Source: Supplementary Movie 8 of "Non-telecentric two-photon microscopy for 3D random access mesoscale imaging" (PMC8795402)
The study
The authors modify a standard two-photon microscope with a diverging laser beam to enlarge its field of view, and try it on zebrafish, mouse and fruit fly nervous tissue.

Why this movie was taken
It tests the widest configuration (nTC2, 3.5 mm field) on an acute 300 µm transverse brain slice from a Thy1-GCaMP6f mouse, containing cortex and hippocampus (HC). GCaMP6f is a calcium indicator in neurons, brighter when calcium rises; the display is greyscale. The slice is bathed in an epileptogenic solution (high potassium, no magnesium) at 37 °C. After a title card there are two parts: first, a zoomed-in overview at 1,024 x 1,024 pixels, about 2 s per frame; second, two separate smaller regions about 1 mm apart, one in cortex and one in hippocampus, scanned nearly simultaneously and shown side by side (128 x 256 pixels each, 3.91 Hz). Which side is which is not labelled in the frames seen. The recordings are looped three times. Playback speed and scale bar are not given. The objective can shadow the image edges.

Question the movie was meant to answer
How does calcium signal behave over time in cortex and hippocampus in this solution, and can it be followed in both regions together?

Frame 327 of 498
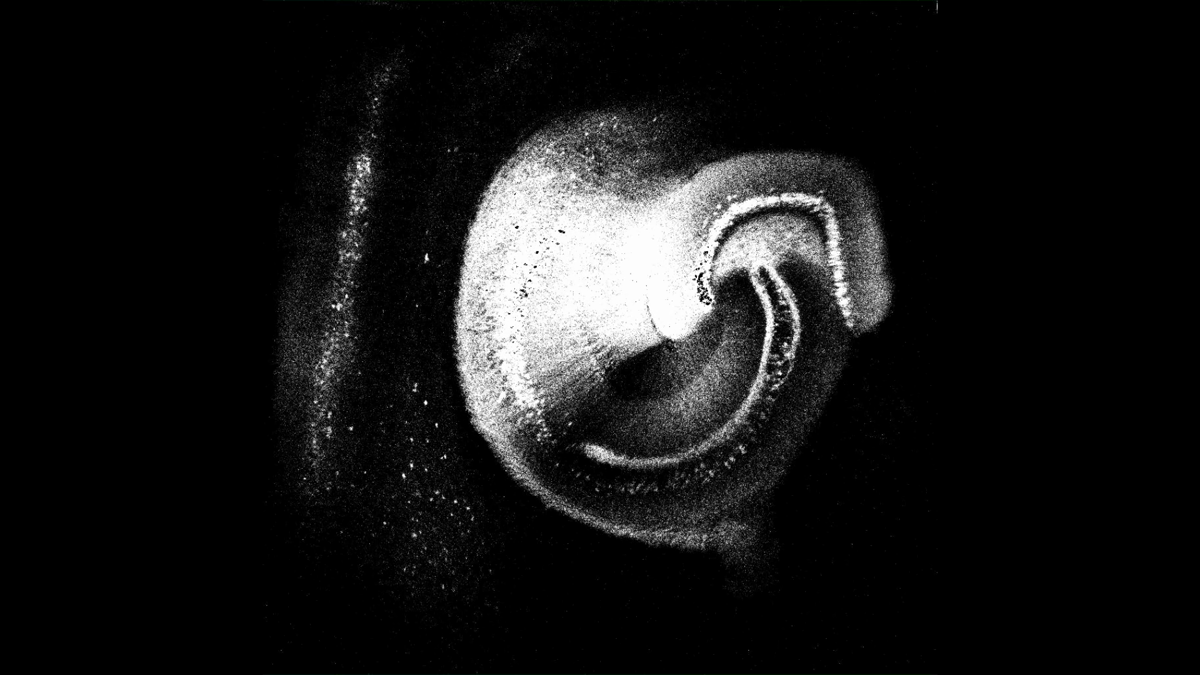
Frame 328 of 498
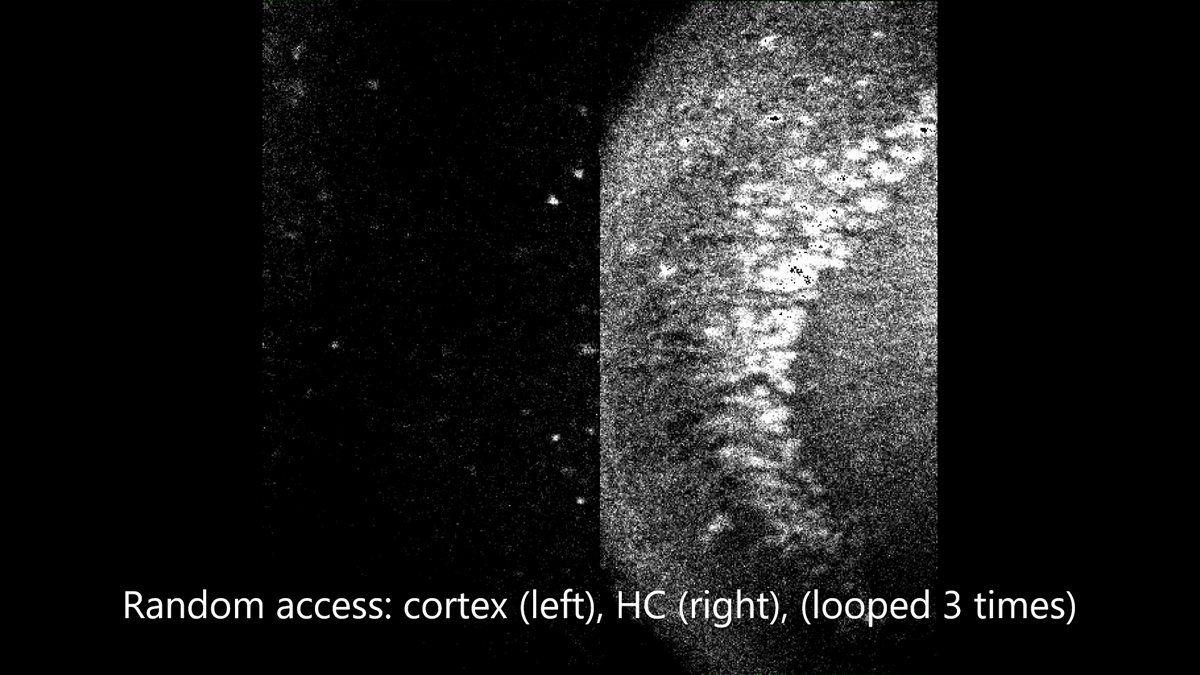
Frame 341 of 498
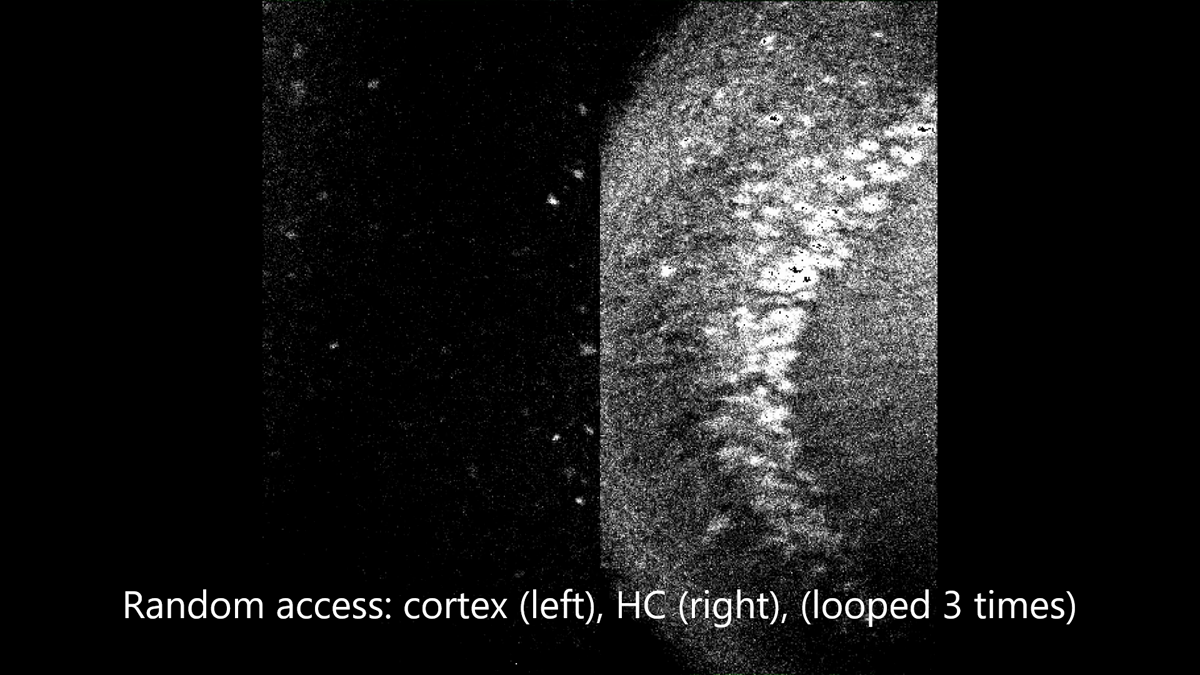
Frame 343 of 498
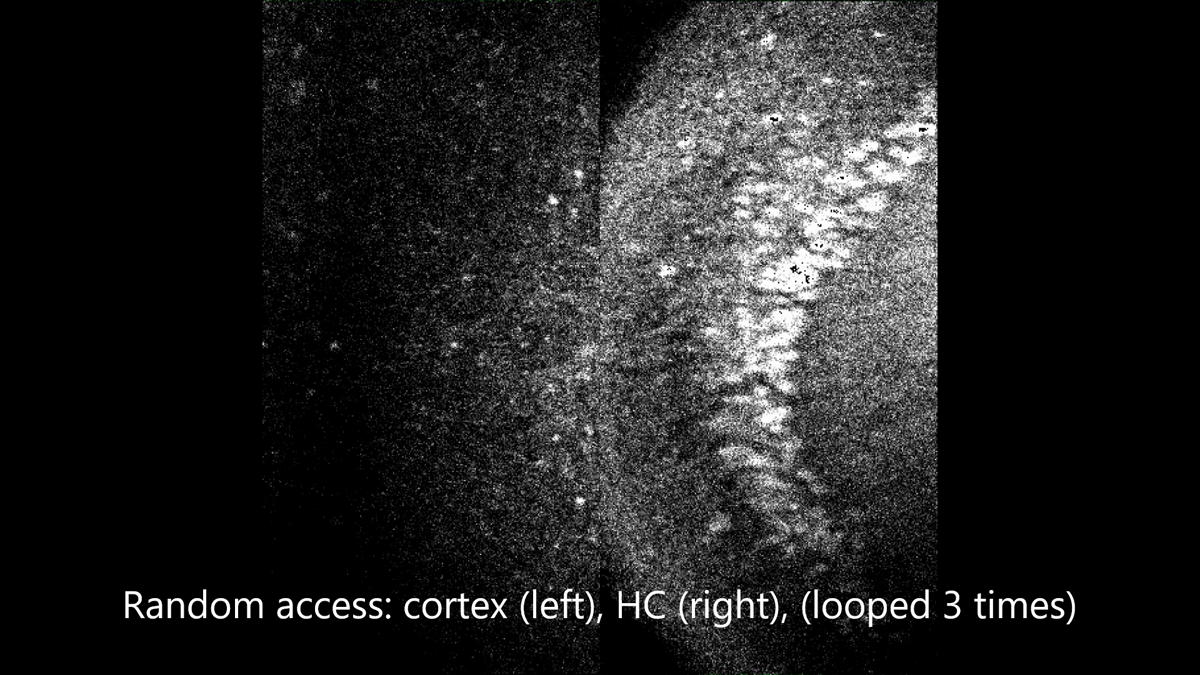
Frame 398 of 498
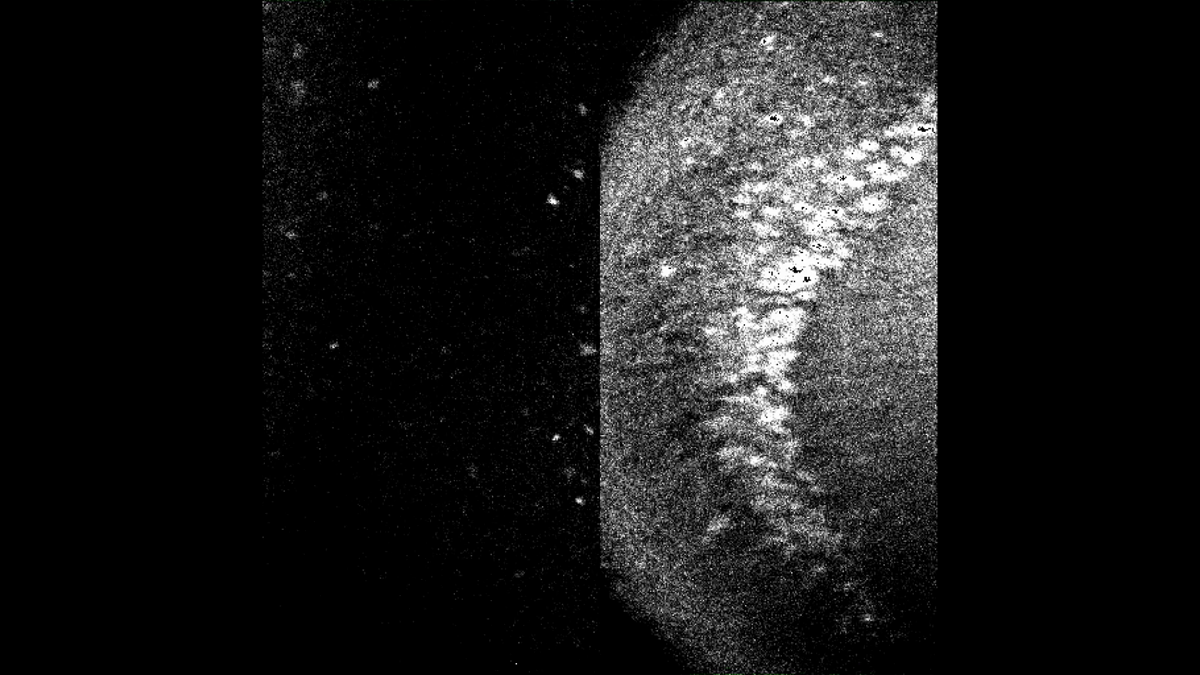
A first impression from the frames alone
One cortical burst follows the first CA1 burst by about 0.8 s, but cortex stays silent after two more CA1 bursts, the last of them the strongest. Seen: CA1 bursts at 337, 367–370 and 383–384, while cortex bursts only once, around 341–343. Known from other zero-magnesium slices: when hippocampus paces neocortex, the lag is tens of milliseconds. Inference: the cortical event is either independent or triggered through a slow, failure-prone route, with cortex refractory for the following 5 s. The strongest CA1 burst has no visible cortical response, but the pass ends one image after it begins, so a cortical response 0.8 s later would be missed. Strictly, only the second CA1 burst is a tested failure.

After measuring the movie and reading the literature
Cortex and hippocampus burst without a consistent lag
In one short clip of an epileptic mouse brain slice a single cortical burst follows one of three hippocampal bursts, but five hippocampal events in the paper's longer traces show no consistent lag, and the clip's stated timing is probably two to four times too fast.

No experiment here tests cause: the tissue was not cut, CA1 was not stimulated, and the movie is one pass from one slice. What can be judged is whether cortical bursts follow CA1 bursts more regularly than chance.

The bursts are real. In 29 distinct images, CA1 fires three times and cortex once. Cells sharpen as the cortical haze fades, as calcium should look. One of three CA1 events is followed by cortex, one is not, and the third is cut off by the end of the pass.

Two details change. Onset images light up only left of a vertical edge. I infer a burst starting mid-scan, which puts the first CA1 onset at frames 335-336 and the lag at 2.5-3.5 images. Fig. 8d draws the scan the other way, so true spread is not excluded. Because scan phase differs, the ranking of burst strength is unresolved. The clock is also doubtful. Noise beats match a 256x512 source and not the stated 128x256. At 1-2 ms per line the lag becomes 1.3-3.6 s (inferred). One result sits badly with this slower clock: a 15-30 s pass should show more than one cortical event at the rate in Fig. 8.

Is the lag meaningful? Across five hippocampal events in Fig. 8g,l, read by eye, the next cortical event comes 5.1, 5.1, 1.4, 1.7 and 7.4 s later, no tighter than shifted data. Two of five fall in the movie's window, as chance predicts (P = 0.45). Six hippocampal peaks in the overview also show no fixed lag, though it is smoothed. A random cortical burst would land this close behind CA1 about a quarter of the time. Against this, two of five lags lie near 1.5 s (P = 0.08), so weak coupling remains possible.

Refractoriness deserves more credit than I first gave it. After two of two giant cortical events in Fig. 8g, cortex stays quiet for 14.4 and 16.2 s. The movie's burst is large, and the second CA1 event probably falls inside such a silence. It is therefore not a clean failure of transmission. Whether refractoriness causes the silence is untested.

The best reading is independent generators and a chance pairing (about 75%). The nearest work, PMC6441889, already describes separate neocortical and hippocampal activity before hippocampal pacing at 58-87 ms, and Fig. 8g,l already plots unlocked events. Little is new, beyond a warning not to read times from this movie using its stated frame rate.

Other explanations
1. Slow, unreliable CA1-to-cortex route: about 10%. For: 1 of 2 testable CA1 events in the movie; 2 of 5 figure lags at 1.35 and 1.65 s (P = 0.08, window chosen afterwards). Against: 2 of 5 in the full 1.3-3.6 s window is chance (P = 0.45).
2. Coupling exists but cortex is refractory after its large burst: about 10%. For, found on rechecking: after the two giant cortical events in 8g the next cortical event comes 14.4 and 16.2 s later, ranks 3 and 2 of 26 intervals; CA1 event 2 comes about 13 images (6.6-13 s, inferred) after the movie's large cortical burst, inside such a silence. So the single "failure" is not a clean test. Against: ordinary cortical events recur after 2.0-5 s, and no stimulus probed refractoriness. This silence could also occur with independent generators.
3. Fast entrainment, 58-87 ms as in PMC6441889: about 2%. Against: the paired onsets are 2.5-3.5 images apart and CA1 event 2 has no cortical partner.
4. The events are display or movement artefacts: about 2%. Against: one panel changes while the other stays flat; somata resolve as the signal fades.
Separate question, the clock: 3.91 Hz is about 5% likely. Against it: pixel format; cortical decay constant 1.3-1.5 images versus events about 1-2 s wide in Fig. 8l (by eye). For it: only one cortical event in 29 images, whereas Fig. 8g,l has one about every 7-8 s, so a 15-30 s pass would be expected to show more, unless a giant event silenced cortex. Indicator kinetics do not decide (GP5.17 half-decay 140 ms).

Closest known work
PMC6441889 (opened) is the nearest: zero-Mg2+ mouse slices; neocortex and entorhinal cortex are active first without hippocampus, later hippocampus paces neocortex at 58-87 ms, and separation lowers their correlation. Same: separate generators in the two regions. Differs: electrical recording; here calcium imaging in high-K+/zero-Mg2+, with CA1 bursting but no measured entrainment. Left as new: at most that cortex and CA1 can both burst without evident locking, in one slice preparation, and this is already plotted in Fig. 8g,l.
PMC3960561 (opened): low-Mg2+ entorhinal-hippocampal slices, interictal events start in CA3, entorhinal leads CA1 by about 80 ms in ictal events. Differs: millisecond lags, entorhinal cortex.
PMC4177405 (opened): indicator decay only.
PMC6778598 (not opened; abstract start): 0 Mg2+ versus 4AP slices.

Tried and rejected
Row-resolved onset timing: the event edges run along columns instead. Template matching of panels to overview: invalid scores, not used. Overview cross-correlation: smoothed display (pixel-noise lag-1 0.65); best circular shift 17 images, r = 0.43, broad. My first-draft use of columns 10-100 to call CA1 events 2 and 3 equal: withdrawn, because those columns were scanned at different delays after onset. My first-draft dismissal of refractoriness: softened after the giant-event intervals. Extra beat peaks at 0.083 and 0.158 that the one-step simulation missed: reproduced by two-step resizing of a 256x512 source.

